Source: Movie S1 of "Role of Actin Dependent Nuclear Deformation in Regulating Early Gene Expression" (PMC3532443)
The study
The authors use T-cell activation as a model to ask how the shape of the nucleus, the cytoskeleton and signalling relate to early gene expression. Naïve CD4+ T cells from the spleen of H2B-EGFP transgenic mice are mixed with 4.5 µm paramagnetic beads coated with surrogate antigens (anti-CD3 and anti-CD28 antibodies) and filmed live at 37°C and 5% CO2.

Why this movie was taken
It is the M− condition, in which no magnet is used and the beads are not held in place; a companion movie shows beads immobilized by a magnet (M+). Green is H2B-EGFP, a histone fusion that marks the nucleus; the grey image is transmitted light, showing cell outlines. The beads are the dark round objects, tinted green in this file. No drug treatment is mentioned. Single panel, 200 frames, 5 s per frame; the printed clock runs from 0 to 995 s. Scale bar 5 µm.

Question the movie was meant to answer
What happens to the shape and position of the T cells, their nuclei and the beads over time when the beads are free to move?

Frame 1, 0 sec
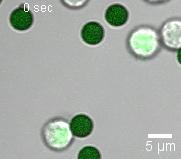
Naïve CD4+ T cells are small, quiescent lymphocytes in which the nucleus nearly fills the cell, leaving only a thin shell of cytoplasm and cortical actin. The beads stand in for an antigen-presenting cell: anti-CD3 clusters the T-cell receptor complex and anti-CD28 supplies costimulation. In other T-cell work, this signalling drives calcium entry and actin remodelling within minutes, spreads the membrane over the stimulating surface and brings the centrosome toward it. The resulting forces could deform or move the nucleus, which H2B-EGFP reports through chromatin. With no magnet, a bead gives the cell a contact but no fixed anchor, so cell pulling might move the bead instead of stretching the cell.

At time zero the cells are still rounded, about 6–7 µm across, with no evident protrusions, as expected of resting cells. One cell already touches a bead, but its outline stays round and has not spread around it; its H2B-EGFP signal lies somewhat toward the bead side, though one frame cannot show whether contact caused this. Another labelled cell has no bead and abuts a neighbour whose H2B-EGFP is weak, perhaps from low expression or focal plane. Contact alone does not establish that receptor signalling has begun.

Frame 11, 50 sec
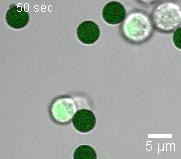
The bead-bound T cell is breaking its resting symmetry. Between about 40 and 50 s it pushes out a smooth, pale protrusion roughly 3 µm wide beside the bead. This is probably an actin-driven lamellipodium, though a pressure-driven bleb could also grow this fast. The cell body shifts nearly 5 µm around the bead, which stays attached and moves much less, so the contact acts as a pivot. H2B-EGFP now lies opposite the protrusion, with granular cytoplasm between, so the initial bead-side offset did not persist. The nucleus may have been displaced by cytoskeletal polarization, but whole-cell rotation would look similar.

The other bright cell moves about 3 µm to meet a bead, its chromatin ending toward that side. Its weakly labelled neighbour and that cell's bead travel together, suggesting adhesion. Several cells share a direction, so fluid drift may contribute. This timing fits early receptor signalling, but nothing here reports it directly.

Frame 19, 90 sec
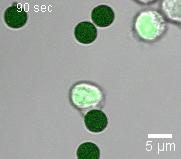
The bead-bound T cell moves its body and nucleus into the space its protrusion opened, as a crawling lymphocyte does when actin-driven extension is followed by rear contraction. By about 65 s the pale lobe has merged with a broader cell body, which favours a lamellipodium, though a refilled bleb remains possible. The cell then swings further around its bead, and by 90 s its H2B-EGFP outline is ovoid, tapering toward the leading side. Squeezing by the cortex could produce this, but so could a tilted nucleus.

Thin cytoplasm now spans the gap between nucleus and bead, so adhesion survives while the nucleus sits back from the contact. The bead moves about 2.5 µm with the cell. Most unbound beads nearby move about 0.5 µm, so towing is likely, but it is not the only force on beads: the bead just released by the other bright cell moves about 2.3 µm toward a neighbouring bead, its last micrometre within 5 s and with no cell touching it. Attraction between these paramagnetic beads, or a parting push, could do that.

The other bright cell extends small, short-lived protrusions but loses its bead by 65 s, so that contact was only transient. Its brighter H2B-EGFP probably reflects nuclear rotation or focus, being too fast for new histone synthesis.

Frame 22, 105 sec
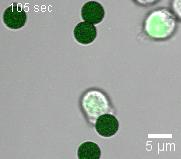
The bead-bound T cell is reorganizing along the axis of its contact. It elongates toward the bead, and by 105 s its cytoplasm flanks the bead on both sides, as if a cup is starting to form. This would suit actin-driven spreading on anti-CD3/anti-CD28, although overlap with the bead hides the true contact area. Nucleus and bead both travel about 2.5 µm in 15 s and stay about 5 µm apart. The bead now lies on the leading side, so the cell is carrying or pushing it rather than towing it behind. Unbound beads do not share this direction: most barely shift, while the one released earlier moves about 2 µm the opposite way and by 95–100 s is touching a second bead. Beads can therefore move and pair without a cell, probably by mutual attraction.

The nuclear outline loses its taper and becomes smaller and rounder, so the earlier ovoid shape was transient: elastic recoil or a change of tilt. H2B-EGFP also dims here but not in the other bright cell, which favours tilt or focus over bleaching; histone loss is implausible this fast.

That bead-free cell also moves about 2.5 µm, briefly trailing a thin process, probably a retraction fibre. Motility therefore does not require a retained bead.

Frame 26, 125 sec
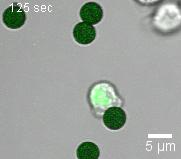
The bead-bound T cell keeps its grip on the bead while pushing out a stronger lobe on one flank. This lobe rounds out, becomes angular by about 120 s, and is a distinct shoulder by 125 s; the opposite lobe persists. This extends the suspected cup, although actin ruffles beside the bead would look similar. Nucleus and bead move together about 2 µm and stay 5–5.5 µm apart. Travel slows as the lobe grows, then resumes, as protrusion followed by contraction might produce. Motion is now mostly across the cell–bead axis, toward the larger lobe, so the bead is carried sideways and no longer leads.

H2B-EGFP recovers by 110 s, supporting tilt or focus as the cause of its dimming. The nucleus stays in the body, outside the lobes.

The bead-free cell moves about as far in the same direction, while unbound beads barely shift. Shared migration cues or weak flow acting on cells remain possible. Its H2B-EGFP vanishes abruptly between 115 and 120 s as its outline blurs; its nucleus probably left the focal plane.

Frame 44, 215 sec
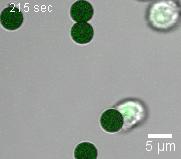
The bead-bound T cell has stopped transporting its bead and now crawls around it, using the contact as a pivot again. The nucleus swings about 90° around the bead, most of it by 185 s and more slowly after, while the bead shifts under 1 µm, much like most unbound beads; the exception is the free pair, in which one bead rolls nearly 2 µm around the other. Lateral actin-based traction or sliding of the contact over the bead could explain the cell's swing; a featureless bead cannot reveal whether it spun too.

Lobes flank the bead nearly evenly at 140 s, then extend and withdraw unequally, so the suspected cup is dynamic and incomplete. By 215 s they are compact or hidden and the cell sits closer to the bead.

H2B-EGFP tapers toward the bead around 155–170 s and finally abuts it, with nucleus–bead spacing falling, unevenly, from about 5 to below 4 µm. Cytoskeletal pulling could draw the nucleus in, but tilt or overlap could mimic this, and the signal fluctuates.

The bead-free cell's H2B-EGFP returns by 155 s, supporting a focal change. It extends a thin process by 200 s, then rounds up: protrusion needs no bead.

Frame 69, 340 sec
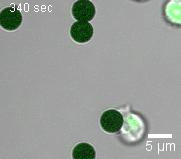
The bead-bound T cell continues to treat its contact as a pivot, now alternating pauses with rapid swings. From 215 to about 300 s it stays compact beside the bead with little net travel. Its body and nucleus then swing roughly 40° around the bead within 40 s, while the bead's net displacement is negligible. The cell therefore relocates itself without transporting its bead, probably through cortical actin flow and a contact that can slide.

The flank being vacated sharpens into a small tip at 300 s, and by 340 s a narrow, knobby process remains there. It is probably a trailing or retracting edge, though a new ruffle is possible.

The nucleus lags: H2B-EGFP lies toward this process, with granular cytoplasm ahead and next to the bead. The earlier nuclear abutment did not last, so no stable nuclear docking is established. The ovoid nuclear profile could reflect squeezing or tilt.

The bead-free cell nearly leaves view; a much brighter nucleus appears there by 320 s, probably the same cell refocused, but identity is uncertain.

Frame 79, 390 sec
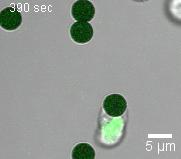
The bead-bound T cell switches from pivoting to elongating behind its bead and carrying it along. Its nucleus completes a swing of roughly 90° around the bead, mostly by 365 s. The knobby process shrinks into the body by 355 s, which supports a retracting edge. Meanwhile cytoplasm appears on the bead's other flank, and by 375 s thin arms border both sides, renewing the suspected cup, probably by actin-driven spreading.

From 350 s the bead moves about 3.5 µm away while unbound beads barely shift, so the cell is probably pushing it. The nucleus initially stays behind, then follows from 365 s. Nuclear elongation at 355–365 s suits squeezing during this stretch, though tilt could contribute; it partly shortens by 380 s yet remains ovoid and close to the bead at 390 s. A movable bead thus still permits transient nuclear deformation.

H2B-EGFP brightens here but vanishes from the cell at the edge by 375 s, best explained by separate focal or tilt changes.

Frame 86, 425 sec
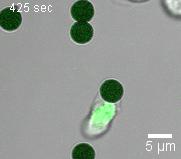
The bead-bound T cell is still carrying its bead ahead of it, and its elongated shape is becoming more strongly front–rear polarized. Most of the transport starts after 400 s: the bead advances about 1.5 µm by 410 s while the rear barely follows, stretching the cell. The rear then moves up and swings about 15° sideways, leaving a rounded tail. Protrusion beside the bead followed by rear actomyosin contraction would fit. Small knobs appear on one flank at 400 s and the other at 415–420 s, so the suspected cup edges keep ruffling or blebbing.

The nucleus travels with the bead, its front end staying close to the contact; by 425 s chromatin-poor cytoplasm fills the tail, perhaps an early uropod. H2B-EGFP spans most of the cell at 410 s, shrinks to a bead-side patch at 420 s and re-expands by 425 s, which is too fast and reversible for simple deformation. Tilt or focus is likelier, weakening my earlier squeezing interpretation.

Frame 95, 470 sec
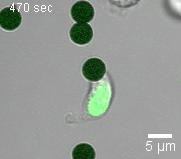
The bead-bound T cell is crawling with its bead in front, squeezing its nucleus forward and clearing its rear. The bead travels almost 6 µm, first along the cell axis and then veering after 440 s, while unbound beads barely move, so cell-generated force remains the likely driver.

At 440 s the cell outline and H2B-EGFP share a waist. Tilt alone explains this poorly, so my last note discounted squeezing too strongly. A cortical actomyosin ring, as described in other crawling lymphocytes, is a likely cause. By 450 s the nucleus is about 8 µm long with a tapered rear, ahead of a bent, chromatin-free tail. Chromatin then rounds up at the back and shortens to about 7 µm by 470 s, suggesting elastic recovery.

The tail thins from 455 s to a faint strand ending in a knob, resembling a collapsing uropod leaving a retraction fibre; whether it detaches is unclear. Granular cytoplasm again separates nucleus from bead, and one flank dominates the contact, so neither nuclear docking nor a symmetric cup persists.

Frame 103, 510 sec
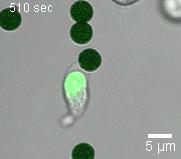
The bead-bound T cell drives its nucleus from rear to front within its own body, repacking itself into a nucleus-forward crawling shape. Chromatin first rounds up at the rear, widening its separation from the bead to about 7.5 µm by 490 s. At 495 s H2B-EGFP is two-lobed, with a dimmer lobe toward the bead; at 500 s it spans the body as a narrow band about 8 µm long, and by 505 s a compact profile lies at the front. The nucleus moves over 4 µm in about 15 s, roughly 3 µm of it along the cell axis, the rest because the whole body shifts sideways. Granular, probably organelle-rich cytoplasm swaps from ahead of the nucleus to behind it in transmitted light, arguing against tilt or focus alone, but the tail tip leaves focus at 505 s, so the cell also tilts. Rear actomyosin contraction probably squeezes the nucleus forward; in effector T cells crossing endothelium, rear myosin IIA is needed to push the nucleus through [PMC3777879].

The cell also extends a thin, pale protrusion past the bead, probably a lamellipodium, leaving the bead on its front flank. The bead moves only about 2 µm overall, so the nucleus is not rigidly coupled to the contact.

The tail did not collapse or detach, as I suggested earlier: it persists as an attached, knobby uropod-like process.

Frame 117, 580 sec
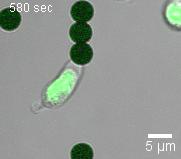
The T cell has lost its freely moving load: its bead moves about 1.5 µm by 520 s, most of it in the last 5 s, joins two unbound beads, then only rocks sideways within about 1 µm. Cell pushing, bead–bead attraction or both could explain that last step. The stationary chain probably now acts as a partial anchor.

Cytoplasm flanks the bead on both sides from 520 s. The rear keeps swinging, fastest after 570 s, while the contact narrows into a pale, nucleus-free neck. Nucleus–bead spacing grows from about 6 to 8 µm, mainly because the nucleus extends rearward; its front edge stays about 1 µm from the bead until 565 s and then draws back only to just over 2 µm. Granular cytoplasm remains at the rear, so the nucleus-forward arrangement is loosened rather than lost. Cortical contraction with the bead held could produce this neck.

H2B-EGFP lengthens from about 5 to 8 µm by 535 s and stays elongated, bending briefly. Stretch along the cell axis is plausible, but the nuclear profile also enlarges with little narrowing, so flattening of a tilted nucleus into focus probably contributes. The uropod-like tail sharpens meanwhile, favouring a focal change over swelling in its earlier blur, and persists.

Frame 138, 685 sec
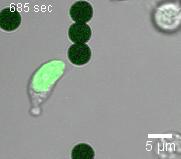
The T cell holds its bead while consolidating a nucleus-forward, uropod-behind shape, then appears to let go. Between 585 and 600 s H2B-EGFP shrinks to a narrow strip near the contact and re-expands by 615 s, while the tail tip blurs and sharpens; this is mostly focus or tilt. Once the signal recovers, the nuclear front lies only about 1 µm nearer the bead than at 580 s, so the real advance is small. The granular cytoplasm behind it compacts into a tapered rear ending in a bulbous uropod, probably through rear actomyosin contraction. The body swings about 12° around the bead until 615 s, then reverses by about 17° by 670 s, while the bead chain shifts less than 1 µm, so the contact serves mostly as a hinge.

Thin cytoplasm still borders the bead at 670 s, but by 685 s the visible front has withdrawn, leaving a gap of just over 1 µm. This suggests detachment, although a tether out of focus could remain.

The nucleus stays about 8 µm long and curves with the cell after this withdrawal. Cortical confinement therefore explains its elongation better than the bead-anchored stretch I suggested earlier. The edge cell's H2B-EGFP fades while its round outline remains, most likely a focal change.

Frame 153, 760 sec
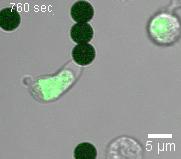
The T cell is still held by its bead, and its nucleus turns and bends with the body. My earlier suggestion of detachment now looks wrong or only briefly true: the front nears the bead by 700 s, and by 710 s pale cytoplasm joins them, from a missed tether or fresh adhesion. This nucleus-free neck then lengthens, the nuclear front drawing back from under 2 to over 3 µm from the bead, while the bead shifts only about 1 µm, so the chain still acts as a partial anchor.

The uropod swings about 25° around the bead between 720 and 735 s. The nucleus keeps its bearing from the bead, but its long axis rotates about 45° with the rear. The body is therefore folding at the neck rather than swinging as a rigid rod, and by 760 s it is turning back the opposite way. Uneven cortical contraction could bend it like this. The nucleus becomes concave along the inner curve, then shortens to about 7 µm and narrows into a dimmer lobe entering the neck, suggesting local squeezing, although tilt may contribute to the dimming.

The edge cell's H2B-EGFP returns, supporting a focal change. A round cell without visible H2B-EGFP travels about 10 µm, bead-free and without an obvious front, so drift remains possible.

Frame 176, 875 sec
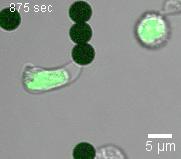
The T cell stays anchored and moves by swinging and bending around its bead, alternately stretching and compacting its nucleus. The pale, nucleus-free neck persists while the cell-side bead rocks by less than 1 µm with almost no net shift. The body straightens by 780 s, swings back by 800 s, then curves again. The nucleus moves only about 10–15° around the bead each way, but its long axis turns up to 40° with the body. Alternating cortical contraction could do this; a steady current cannot explain the reversals, although an out-of-focus body drifting past at about 1 µm/s from 780 s shows that a brief current could have aided that swing. The nucleus stays roughly 8–10 µm from the bead, so contact is not drawing it in.

As the body straightens, the nucleus lengthens by about a third, from 7 to 9.5 µm by 785–790 s, and narrows. It is blunt and about 8.5 µm long at 800 s, irregular and near 7 µm with a dimmer front lobe at 835 s, then slim and straight at about 8 µm by 875 s. Reversible stretching along the body axis and squeezing fit, with some tilt.

The uropod fades around 820 s, bends across the rear by 835 s, then shortens into a blunt, granular rear. Remodelling is likely, but the drifting body passes close enough that it may have pushed it.

The cell without visible H2B-EGFP meets another bead by about 800 s without clearly spreading. The edge cell's H2B-EGFP signal broadens while it stays round, probably from focus or rotation.

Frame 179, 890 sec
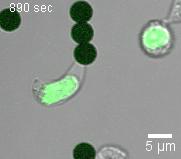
The T cell makes another hinge-like swing around its anchored bead, now turning body and nucleus together. After a pause until 880 s, the nucleus swings about 18° by 890 s while staying roughly 9 µm from the bead, and its long axis turns by a similar amount. The neck stays attached and bends at the bead. The chain's cell-side end shifts about 0.5 µm and its far end less, so the cell is probably levering it slightly. Cortical contraction remains plausible.

The nucleus stays about 8.5 µm long but curves slightly with the body. Its bead-side lobe is dimmer until 885 s, then bright by 890 s, favouring tilt or focus over lasting deformation. The granular rear narrows into a small process, suggesting the uropod is re-forming.

The round edge cell moves about 2 µm alongside an unlabelled neighbour whose pointed end touches it. That neighbour may be pushing or carrying it, but their direction resembles the T cell's swing, so brief flow could contribute.

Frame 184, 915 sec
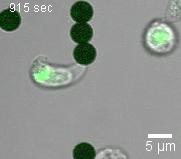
The T cell bends more tightly around its anchored contact, swinging its rear much farther than its front. It pauses until 900 s, then its nuclear rear travels about 5 µm by 915 s, accelerating, while the bead-side end moves roughly 1.5 µm. The pale neck stays attached and the bead chain hardly shifts. Uneven cortical contraction probably drives this hooking. The edge cell moves only about 1 µm in a different direction, which argues against the shared flow I considered.

H2B-EGFP fades from the bead-side end, leaving a bright rear patch by 915 s, yet an oval outline in transmitted light still extends forward, probably marking the nucleus. Chromatin has therefore probably not retreated. The edge cell's signal shrinks at the same time as its outline thickens, favouring a shared focal shift, perhaps with nuclear tilt.

The granular rear broadens into a rounded cap, so the narrow process at 890 s was not clearly a re-forming uropod.

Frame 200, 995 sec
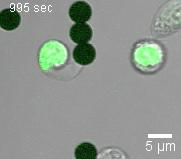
The T cell curls its rear back toward its anchored bead and rounds its nucleus while the pale neck still holds the contact. H2B-EGFP fills a kidney-shaped profile again by 930 s, confirming that the earlier fading was focus or tilt. The nucleus then broadens, and after 970 s the body folds quickly: the granular rear turns inward, and chromatin forms a C at 980 s and a nearly round, roughly 6 µm profile with a short tail by 995 s. Cortical contraction and elastic recovery of the nucleus are probable, though tilting on end could exaggerate this rounding.

The nucleus first sits back about 10 µm from the bead, from 930 to 970 s, then comes about 3 µm nearer, nearly all of it between 970 and 985 s, while the neck widens into a thin sheet and the chain hardly shifts. The approach therefore looks like body folding, not docking. The edge cell first shifts briefly the other way, then travels over 4 µm with its pointed neighbour close behind, which keeps pushing plausible; its H2B-EGFP dims, then strengthens, probably through focus.

Over the whole movie, the bead-bound cell repeatedly reshaped its nucleus reversibly, without settling into a stable contact geometry.

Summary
A naïve T cell gripping an anti-CD3/anti-CD28 bead became motile and repeatedly reshaped itself and its nucleus. It began round at 0 s and by 50 s extended a protrusion. Through 125 s it shifted between circling its bead and carrying it. It pivoted with little bead transport from 140 to about 340 s, then pushed the bead ahead by about 11 µm from 350 to 470 s, developing an elongated body and a uropod-like tail. Actin protrusion and rear actomyosin contraction probably drove this, though neither was labelled.

The nucleus pinched at 440 s, reached about 8 µm long by 450 s, and moved from rear to front at 490–505 s. By 520 s the bead had joined two others, which partly anchored it. The cell then swung and bent around a pale, nucleus-free neck; an apparent detachment at 685 s did not last. As the body straightened, the nucleus stretched from about 7 to 9.5 µm (760–790 s), its longest, then shortened again. By 995 s the cell had curled beside the bead and its nucleus had rounded to about 6 µm.

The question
The movie answers this partly. For one cell, a free bead was moved about 15 µm net while the cell changed from round (0 s) to lobed (125 s), elongated (470 s), bent (760 s) and curled (995 s). The nucleus elongated, turned and bent reversibly, lying from under 4 to about 10 µm from the bead, without stable docking. Most unbound beads moved little, but one shifted about 5 µm by 125 s and closed the last gap to another within about 10 s with no cell touching it; the T cell's bead also joined the chain abruptly. Attraction between paramagnetic beads therefore probably contributes to some bead movement. After 520 s the chain restrained the bead, so the free-bead test covers mainly the first half. In the companion M+ movie, where the bead stays almost still, a cell also elongates and swings around a pale neck, so these shapes do not require a free bead; one followed cell in each movie cannot show a difference. Focus, tilt and saturated H2B-EGFP limit shape and brightness readings. Signalling and gene expression are not shown.

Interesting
First, the nucleus moved over 4 µm in about 15 s (490–505 s), about 3 µm of it along its own cell, exchanging places with granular cytoplasm. This could be contractile squeezing that restores nucleus-forward polarity; rear myosin IIA helps drive the nucleus in effector T cells crossing endothelium [PMC3777879]. I am fairly sure of a real movement, less of its size because the tail left focus at the same time, and unsure of the cause. Image myosin II and actin with H2B in 3D, with and without myosin inhibition.

Second, the bead-bound cell lost its bright, rounded look and its H2B-EGFP profile enlarged (0 versus 470 and 760 s). Spreading may flatten the nucleus, or chromatin may decondense. However, a round edge cell with no visible bead also showed a larger profile late on, about 15 µm² at first and often above 20 µm² after 820 s, if it is the same cell, so focus or display may explain part of this. Confidence is low. Measure nuclear volume and height by confocal imaging, using uncoated beads as controls.

Third, the nucleus-free neck held the bead for minutes while the body swung both ways (710–995 s). It may be an actin-rich adhesion acting as a hinge. I am confident of the swinging, not the composition. Label actin, LFA-1, receptor and centrosome, and track marked beads for rotation.

